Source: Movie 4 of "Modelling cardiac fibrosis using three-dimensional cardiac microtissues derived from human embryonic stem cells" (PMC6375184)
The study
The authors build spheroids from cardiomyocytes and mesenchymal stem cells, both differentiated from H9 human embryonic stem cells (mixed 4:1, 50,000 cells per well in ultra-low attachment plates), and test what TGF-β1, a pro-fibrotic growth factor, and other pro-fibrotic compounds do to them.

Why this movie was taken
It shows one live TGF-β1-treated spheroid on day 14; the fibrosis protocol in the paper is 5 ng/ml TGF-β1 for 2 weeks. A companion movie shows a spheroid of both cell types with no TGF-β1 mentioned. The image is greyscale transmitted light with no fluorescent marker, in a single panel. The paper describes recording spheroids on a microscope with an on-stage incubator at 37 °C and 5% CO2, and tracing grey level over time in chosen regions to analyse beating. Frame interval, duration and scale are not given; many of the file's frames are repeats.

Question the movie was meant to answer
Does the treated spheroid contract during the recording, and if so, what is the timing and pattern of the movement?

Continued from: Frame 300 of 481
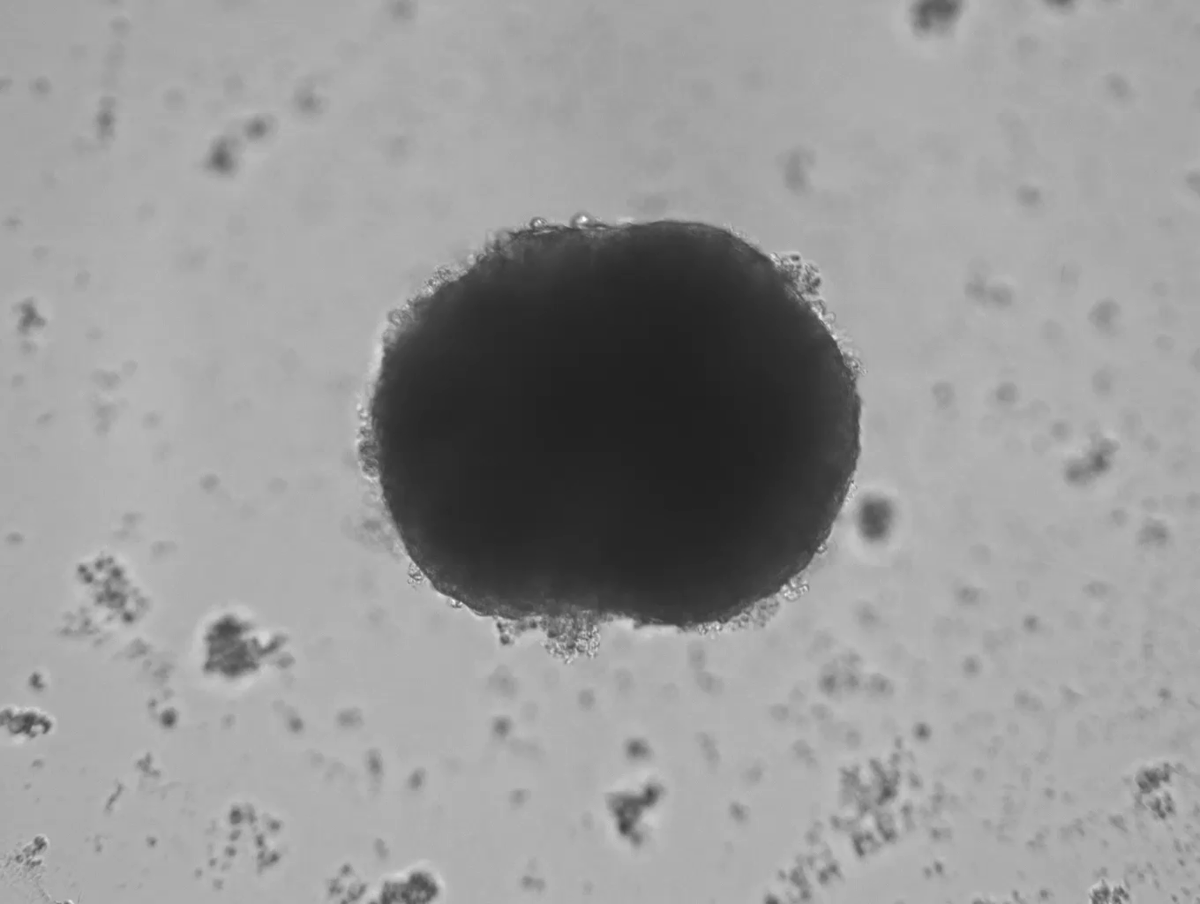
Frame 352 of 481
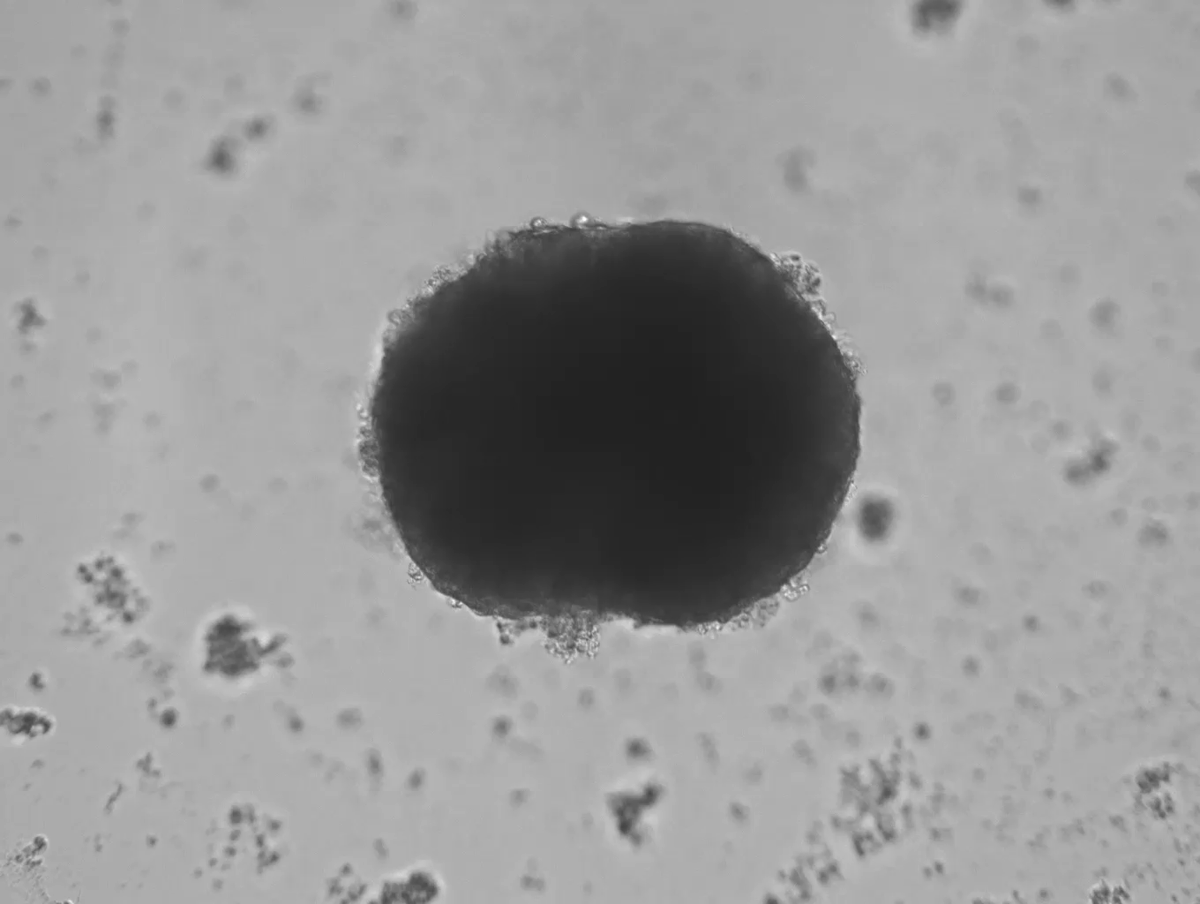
The cardiomyocytes fire a full beat early in this interval, and the tissue then rests in the same shape as before. The attached cells begin to move at about frame 305, peak at frame 307, slip back to about a third of that at frame 310, and are pushed out again at frame 314, reaching over four fifths of the first push. The fast release is finished by frame 317, a small remnant settles slowly, and the rim is quiet through frame 352. The loose clumps in the well do not follow.

The beat is as large as its predecessors, about one degree of turn, and starts about 56 frames after the last onset, so a stable pacemaker region remains the best explanation. The interval is two or three frames longer than the earliest ones, a hint of slight slowing. The recovered resting outline suggests that the cells relax between beats without accumulating contracture. Regular beating shows that excitability survives in this tissue, not that force or conduction is normal.

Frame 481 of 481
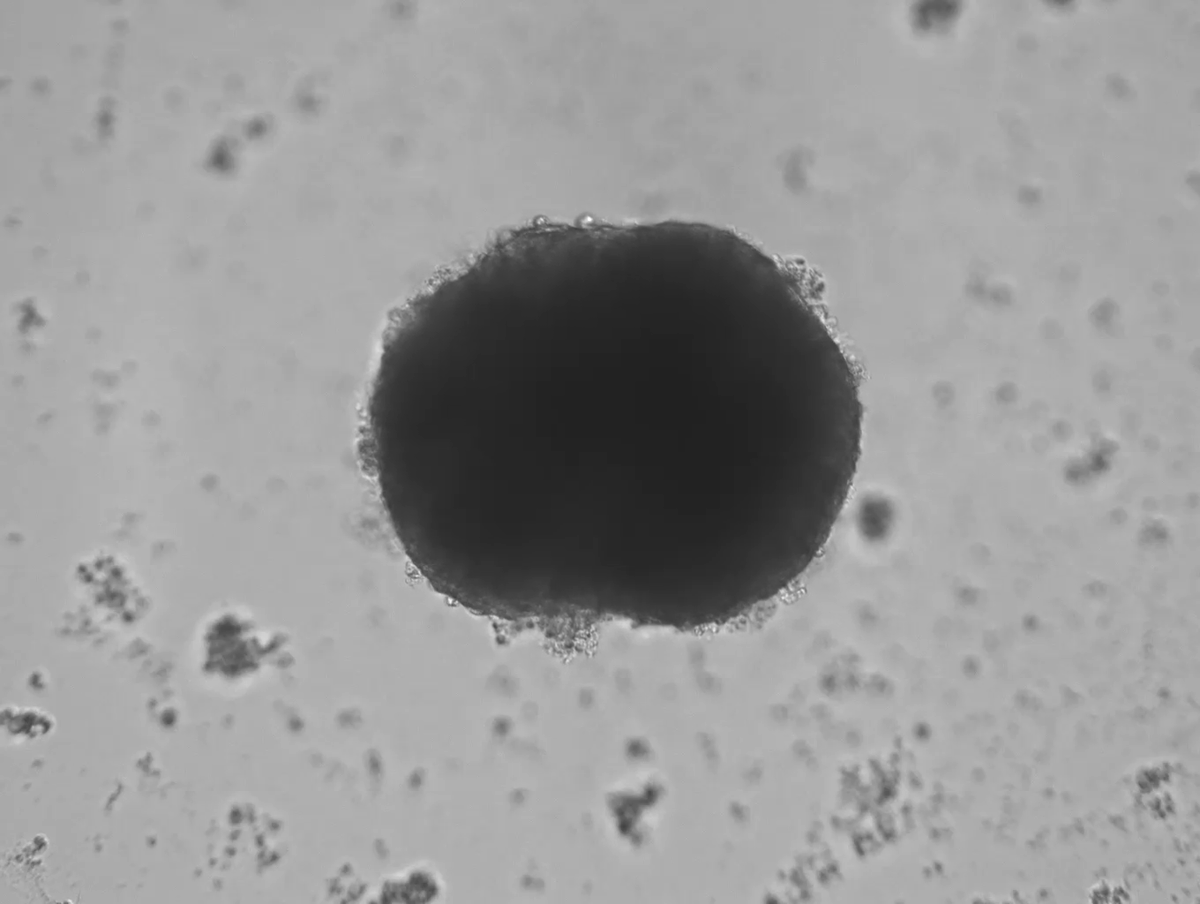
The cardiomyocytes beat three more times, and the recording ends in the middle of the last beat, so this tissue still contracts spontaneously and rhythmically. Onsets fall at about frames 361, 417 and 473. Each beat again has two pushes in the same rotary sense: peaks at frames 363 and 370, then 419 and 426, then 476 with the second push still displaced at frame 481. Between pushes the rim slips back to about a third of the first peak. After each completed beat it releases quickly and then settles slowly, and the loose clumps in the well do not follow.

The long rest and abrupt turn fit slow depolarisation of a pacemaker region followed by coordinated calcium-triggered shortening; release from the last beat is not seen. The intervals are now a steady 56 frames, against 53 to 54 at the start, so the rhythm has slowed by about 5%, while the size of the first push is unchanged. The beats themselves also last slightly longer than the first ones, so a general slowing of the cells is possible, and so is a small change in how the file samples time. Excitability and shared contraction are present, but the small rim movement cannot separate stiffening from weak force or an unfavourable view.

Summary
Cardiomyocytes power this spheroid. In such tissue, spontaneous depolarisation triggers calcium release, sarcomeres shorten, and the cohesive stroma carries the pull to the surface. Here cells attached all round the rim shift briefly and return while loose clumps in the well stay behind, so the tissue itself moves.

Nine beats begin near frames 34, 87, 141, 194, 249, 305, 361, 417 and 473. Each lasts about 10 to 12 frames and contains two pushes six to seven frames apart. The first turns the body by about one degree; the rim then slips back to between a third and a half of that, and a second push reaches about 80 to 90% of the first. A fast release follows, then a slow settling through a rest of roughly 42 to 45 frames. The last beat is unfinished at frame 481.

During the first push the outline lengthens by just under 1% along its long axis and shortens by up to half that across it. This fits contraction as the brief state and rest as the long one. The resting shape recurs after each completed beat, with no accumulating contracture. Calcium, collagen and force were not measured.

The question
Yes, the spheroid contracts, and the movie answers this clearly: eight complete beats and a ninth under way, best seen in frames 34 to 44, 141 to 152 and 249 to 260, with frames 27, 131 and 300 as rest. The pattern is a brief, reversible, two-push turn separated by long pauses, with no skipped or extra beat.

Timing is answered only partly. Onsets are 53 to 56 frames apart, but without a frame interval I cannot give beats per minute. No frame within a beat duplicates its neighbour; repeats during rests cannot be excluded.

The effect of TGF-β1 cannot be judged. The companion clip, described as both cell types with no TGF-β1 mentioned, is the same recording: same spheroid, same loose cells, and the same nine beats in the same frames. At least one of the two labels is therefore incomplete or wrong, there is no untreated control for this spheroid, and the treatment rests on the label. In other heart microtissues, made from iPSC-derived cardiomyocytes and cardiac fibroblasts, TGF-β1 and activated fibroblasts gave faster beats of lower amplitude (PMC7290967); this movie can neither support nor contradict that.

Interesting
1. Every beat has two pushes, at every rim site followed. Both point the same way and the rim as a whole does not swing past rest between them, which argues against simple rebound. Because sites on both lobes move almost together, one lobe following the other is not supported, though a stiff body could hide it. A closely coupled second excitation, or one contraction that rocks the body out, back and out again, remain possible. I am confident of the shape, unsure of the cause. Voltage or calcium imaging with motion tracking would show one or two excitations per beat.

2. The interval lengthens from about 53 frames early to 56 later, and the beats lengthen slightly too. Pacemaker cells may be slowing, perhaps with cooling or light exposure, but uneven frame timing would look the same. I am confident of the frame counts, not of the biology. Original timestamps and a longer recording would settle it.

3. The whole rim turns in one sense, but the lobe with the shoulder cluster moves several times further than the opposite flank. Uneven muscle or stroma could twist the tissue, or contraction could rock it on the well floor. Confidence in the motion is high, in its cause low. Embedding spheroids in soft gel, then staining troponin and collagen, would distinguish them.

